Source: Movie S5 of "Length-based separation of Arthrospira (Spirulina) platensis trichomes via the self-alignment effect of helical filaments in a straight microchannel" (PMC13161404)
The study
The authors pump suspensions of A. platensis strain NIES-39, a cyanobacterium forming helical multicellular filaments (trichomes, about 10 µm in diameter and about 100 to 600 µm long), through straight PDMS microchannels 50 µm high that open into an expanding channel. They film how trichomes travel at different flow rates and channel widths (150, 200 and 300 µm).

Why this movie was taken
It is the example from the 300-µm-wide channel, the widest tested. It is a single grey-scale, label-free high-speed view on an inverted microscope; there is no fluorescent marker. The straight channel is at left and the start of the expanding channel at right. The small rectangles and the number 40 are fixed marks on the chip, apparently position marks in mm. The paper's recording rate is 2900 frames per s, 2 µs exposure; the file repeats frames, so playback is slowed. The flow rate of this clip is not stated and there is no scale bar; the channel width (300 µm) can serve as scale.

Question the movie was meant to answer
What shape, orientation and position do trichomes take as they flow along this wider channel?

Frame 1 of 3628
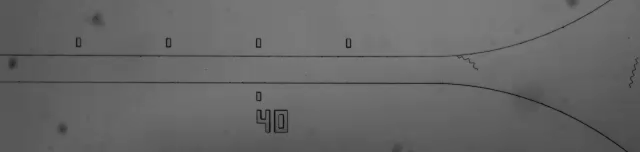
Each Arthrospira trichome is a single row of cells joined end to end at cross-walls and coiled into an open helix. From other work, the shared peptidoglycan wall, under turgor, gives the filament its shape and elasticity, so it can bend or stretch under load and spring back. Its thylakoids absorb light, which together with refraction probably makes it visible without a label. Trichomes can glide, but far too slowly to matter at these recording speeds; the pumped medium should carry them. In a straight channel, flow is fastest at mid-width and shear is strongest near the walls, so shear should rotate an elongated body and may deform it. The experiment asks which shape, orientation and position result when the channel is about as wide as a trichome is long.

Two trichomes are in view, both already at or beyond the channel exit, and the straight section holds none. Scaled to the channel width, the one at the mouth is about 300 µm long and the one farther out about 350 µm, with regular coils and no obvious unwinding. The one at the mouth lies obliquely, its upstream end close to the side wall; the one farther out lies nearly across the stream. Slowing, spreading flow in the expansion could turn filaments crosswise, but one frame cannot show whether it did.

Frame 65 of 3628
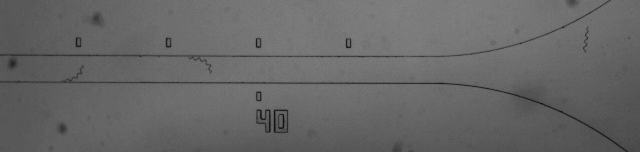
The flow carries trichomes through the straight channel in a bent, asymmetric posture, then turns them broadside once it spreads. Two new trichomes have entered, one along each side wall. Each trails its upstream end close to the wall, while its leading end curves toward mid-width. The first keeps this hooked posture for about 2 mm without tumbling. Probably the faster central stream draws the inner end ahead while slow fluid, perhaps with wall contact, retards the outer end, and wall elasticity balances the bending. The mirror-image bends at opposite walls favour flow over inborn curvature, though two filaments are few.

The trichome that was at the mouth slowed as it moved into the expansion, swung progressively from oblique to crosswise and straightened, keeping its coils. This supports the suggested reorientation: diverging streamlines probably carry its outer end sideways while deceleration lets its trailing end catch up. Elastic recoil and lateral stretching could both contribute to the straightening.

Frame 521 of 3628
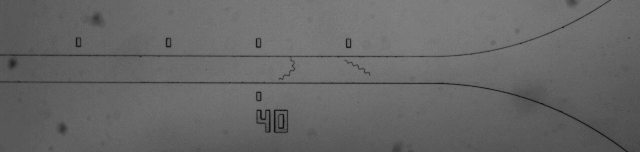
Trichomes in this wide channel take more than one posture, and a single trichome passes through several of them before it reaches the expansion. The two wall-side trichomes kept their upstream ends near opposite walls to the channel exit. They then slowed in the expansion, straightened and turned nearly crosswise, each staying on its own side. With three filaments now doing this, spreading flow is a stronger explanation for that turn. Their lengths changed by less than 2%, so relaxation of bending explains the straightening better than marked stretching.

After a gap with no trichomes in view, two more entered. The leader came in straight and nearly lengthwise, swung within one recorded frame into a hook and then a crosswise bow, and now lies oblique and almost straight again, tilted the other way. All this took about 3.5 mm of straight channel, so shear alone can rotate a trichome, and the bow was a stage of that rotation. Its follower spans nearly the whole width as a bow, its middle ahead and both ends trailing near opposite walls, and has grown lopsided as it too begins to tilt. Faster central flow probably pushes the middle while slow near-wall fluid holds back the ends.

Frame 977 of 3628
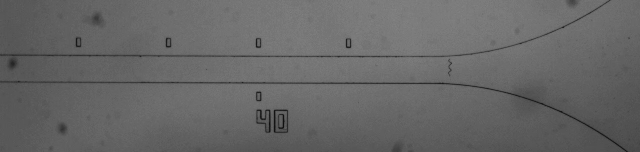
The bowed trichome straightens while still in the straight channel, so a bow can open without any help from the expansion. As it swung from crosswise to nearly lengthwise it became almost straight; at the mouth it swung back through a brief crosswise bow, then straightened again as the flow spread. The oblique one also reached nearly lengthwise before the exit and turned to within about 20° of crosswise beyond it. Neither changed length measurably, which fits a wall that bends and recovers elastically as drag along the cell row rises and falls.

Two more then passed singly, first along one wall and then along the other, each trailing its upstream end at the wall with its leading end inward. Their mirrored postures strengthen the case for flow-imposed posture over inborn curvature. Both rocked by about 10° or more between recorded frames, so the wall-side posture is steady only on average. In the expansion each turned slightly past crosswise, outer end ahead; recoil alone would not do that, so the flow itself must rotate them.

The latest trichome, about 200 µm long, entered oblique, became crosswise within roughly 1.5 mm and stayed within about 15° of crosswise for more than 3 mm to the mouth, near mid-width and clear of both walls. Drag was probably nearly balanced between its ends.

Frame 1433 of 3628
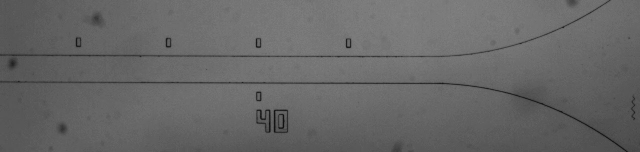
Longer trichomes bend more than short ones, which suggests that drag builds up along the cell row until the wall's stiffness can no longer keep it straight. One spanning the channel folds into a chevron, apex at mid-width and both ends trailing near opposite walls, and holds this fold almost unchanged for nearly 5 mm. A trichome of about 200 µm enters overlapping it in projection and then pulls ahead. This short one stays almost straight but rocks, tilting first one way, then through crosswise to the other.

The chevron is the slowest trichome so far, about 0.8 m/s at the paper's recording rate against about 1.45 m/s for the short one, and slower even than the earlier wall-side ones. Ends in slow side-wall fluid would therefore not explain its speed alone. Its coils look about 40 µm across in a channel 50 µm deep, so contact with the floor or ceiling may add drag.

In the expansion the chevron opens into a gently curved, nearly crosswise filament of about 420 µm, close to its folded length, which fits elastic recoil. Two later trichomes, one along each wall with upstream ends trailing, also turn crosswise and straighten on their own sides; the last is now leaving. The crosswise trichome from the mouth stayed crosswise and similar in length, so spreading flow apparently preserves this orientation too.

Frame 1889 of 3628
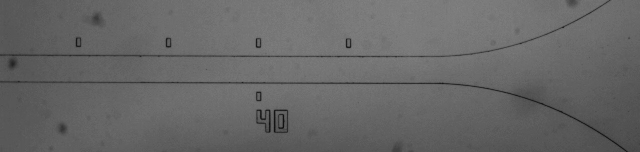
Short and long trichomes travel differently: a short filament overtakes a long one. The last of four passing through, about 200 µm long, oblique and nearly straight, moved at about 1.45 m/s at the paper's recording rate. It closed on the long bowed filament ahead (about 1.15 m/s), overlapped it in projection at the mouth and came out in front. The short body lay clear of both side walls and probably met less slow near-wall fluid, though small differences in depth could also matter.

In the straight section, the first trichome still trails its upstream end along one wall after more than 4 mm, so this posture is sustained there, with slight rocking. The next, nearly spanning the channel with one end lagging at the wall, also keeps its hook all the way to the mouth and straightens only within about the first millimetre beyond it. The third holds a lopsided bow, one end trailing at the opposite wall. These steady bends end only where the flow spreads, so the load that bends the cell row seems to persist along the channel and ease in the expansion. Beyond the mouth all are straight or gently curved and nearly crosswise, with coils intact, again consistent with elastic recoil plus reorientation by spreading flow. The view is now empty; trichomes arrive in irregular bursts.

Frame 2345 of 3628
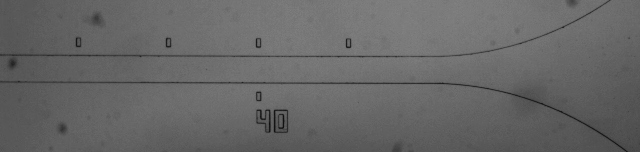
A single short trichome crosses the otherwise empty view, and it again behaves as a nearly stiff rod, in keeping with the idea that short filaments gather too little drag to bend strongly. In the straight channel the trichome spans about 220 µm and lies oblique but nearly straight, keeping a tilt of 15–20° from crosswise for about 4.5 mm. Its trailing end sits close to one wall and its leading end past mid-width, which fits slower near-wall fluid holding back the outer end. That it neither tips further nor tumbles suggests that drag on its two ends stays in balance along this stretch.

By the time it is well into the expansion, it lies almost exactly crosswise with its coils intact. Its span is unchanged within error, so no stretching shows. It has shifted slightly farther toward its own side, as diverging streamlines would carry it. With no neighbour visible, contact or crowding is unlikely to drive the turn; spreading, slowing flow acting on one filament appears to be enough. The view then empties again.

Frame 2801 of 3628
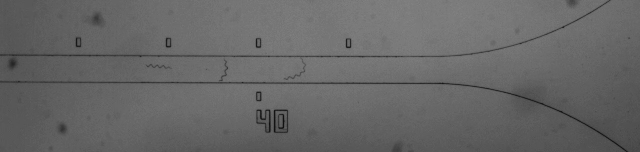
A trichome is travelling almost lengthwise, within about 5° of the stream, near mid-width and nearly straight at about 280–300 µm. Aligned this way, its cells sample similar flow speeds, so differential drag should be weak and there is little to bend it. It is the fastest trichome in view, about 1.7 m/s at the paper's recording rate, and is closing on the two ahead, as expected for a body wholly in fast mid-width fluid.

Ahead of it, a shorter trichome spans most of the channel nearly crosswise. The leader, about 400 µm, forms a hook with one end trailing at the wall. The leader was straight and oblique on entering, then bowed and is now tilting again, so its hook is a passing stage. The same cell row is straight when oblique and bent when crosswise, which ties bending to how unevenly flow loads it as well as to length.

Earlier, a denser burst passed. A bow of about 400 µm kept its shape to the mouth. Several followed along one wall; one of these came in nearly lengthwise and swung into a hook within two recorded frames, so lengthwise travel can be brief. They straightened and turned nearly crosswise on that side, while two trailing from the opposite wall emerged on theirs. Spreading flow and elastic recoil still fit the expansion behaviour.

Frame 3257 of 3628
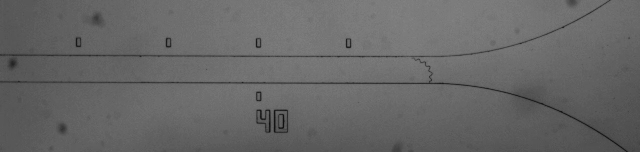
The lengthwise trichome turns crosswise while still in the straight channel, well before the flow spreads. Within two recorded frames (about 0.7 ms at the paper's rate) it goes from nearly lengthwise through a hook to a crosswise bow, about 1.6 mm short of the mouth, and stays bowed to the exit. While lengthwise it cut the gap to the filament ahead from about 1.0 to 0.6 mm; once crosswise it slowed and the gap stopped closing. The cause of the turn is not visible; shear on a slightly tilted filament is the likeliest. The long leader also straightened obliquely and then bowed again in the straight channel, so the wall can bend and recover repeatedly within milliseconds. All three then straightened crosswise in the expansion at about 280, 290 and 390 µm, close to before. Two overlap in projection there, so contact is possible.

A lone trichome of about 210 µm travels within about 30° of lengthwise for over 4 mm, crossing from one slight tilt to the other. It then swings most of the way to crosswise in one recorded frame just at the mouth. Neighbours are not needed, but whether the onset of spreading or shear triggered this turn cannot be separated.

The last long trichome, near 400 µm, spans the channel as a lopsided bow and keeps it for over 4 mm, one end trailing at the wall, consistent with sustained uneven drag.

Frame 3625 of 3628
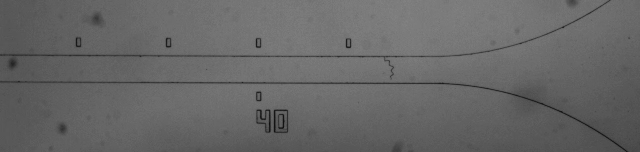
The last trichome turns in the straight channel, again showing that spreading flow is not the only thing that can reorient a filament. It enters within about 20° of lengthwise, tilts, and within two recorded frames (under 1 ms at the paper's rate) swings to a nearly crosswise hook, one end lagging at the wall. The turn is over within about the first millimetre in view; the hook then persists, tilted 20–30° from crosswise, for about 3 mm and is still short of the mouth. A fast turn followed by a long hold suggests that a trichome can pass quickly through one orientation and linger in another. Simple near-wall shear should draw its inner end ahead rather than turn it crosswise. The coils nearly fill the channel depth, leaving little room for end-over-end tumbling through it, so the swing was probably mainly in the plane of view; rolling of the helix or contact with the floor or ceiling may have started it.

Another, about 285 µm long, was oblique along one wall and kept that tilt to just beyond the mouth, turning crosswise only farther out on its own side. The bowed trichome straightened crosswise at about 400 µm, again consistent with elastic recoil.

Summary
Arthrospira trichomes are coiled rows of joined cells whose elastic wall lets them bend and recover; in other work the helical form of this species resists bending far more than its straight form (PMC5945045). Here the flow carried them in irregular bursts. The file repeats each recorded frame seven times, so at the paper's rate the clip spans about 0.18 s and trichomes move at about 0.8–1.7 m/s; gliding was negligible. In the straight channel, faster mid-width fluid probably drew the middle or one end ahead while slow near-wall fluid held back the rest. Long trichomes formed hooks, bows or a chevron, some held for 4–5 mm (frames 1433, 1889, 3257). Filaments near 200 µm stayed nearly straight (frame 2345). Others changed posture on the way, swinging between lengthwise, oblique and crosswise before the expansion, the fastest turns taking under 1 ms (frames 521, 977, 3257, 3625). In the expansion, bent trichomes straightened at similar length and nearly all followed ones turned crosswise, keeping their coils. Wall-side ones turned slightly past crosswise, so flow rotated them as well as letting them recoil.

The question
Partly answered. In the 300-µm channel, trichomes keep their coils but take no single posture, and several change posture within the field of view. Most lie oblique or crosswise; many are curved, with one or both ends trailing near side walls (frames 521, 2801, 3625). Short ones are nearly straight but may rock. Lengthwise travel is a minority state and usually brief, ending in or at the end of the straight channel (frames 2801, 3257). Wall-side ones keep their tilt on average to the mouth. Positions range from along either wall to mid-width or spanning the channel, so no tight focusing is evident. Beyond the mouth they are mostly straight and crosswise, generally on the side where they travelled. Depth, flow rate and upstream history are unknown, and one clip cannot show the effect of width.

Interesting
1. Long trichomes (near 400 µm) bend where those near 200 µm stay straight. Drag may exceed wall stiffness above a critical length. Orientation matters too: one filament of about 400 µm was straight when oblique and bowed when crosswise (frames 2801, 3257). Moderately sure. Test: sort or shear filaments by length, vary flow rate, and fit curvature to a bending model.

2. Bent trichomes straighten without visible breakage or loss of coils, in the expansion (the chevron, frame 1433) and also in the straight channel when they tilt (frames 977, 3257). The wall and cross-walls may store bending elastically, helping filaments survive turbulence. Fairly sure of recovery, less sure of mechanism, because flow could also pull them straight. Test: stop the flow abruptly and time recoil, with and without mild lysozyme or osmotic treatment, then check viability.

3. Several trichomes rotate in the straight channel while others of similar length hold one posture for 4–5 mm. Starting tilt, helix rolling, or contact of the roughly 40-µm-wide coil with the floor or ceiling of the 50-µm-deep channel may decide which. Sure of the turns, low confidence in the cause. Test: track filaments with two-view imaging at a higher frame rate, and compare helical with straight mutants and deeper channels.

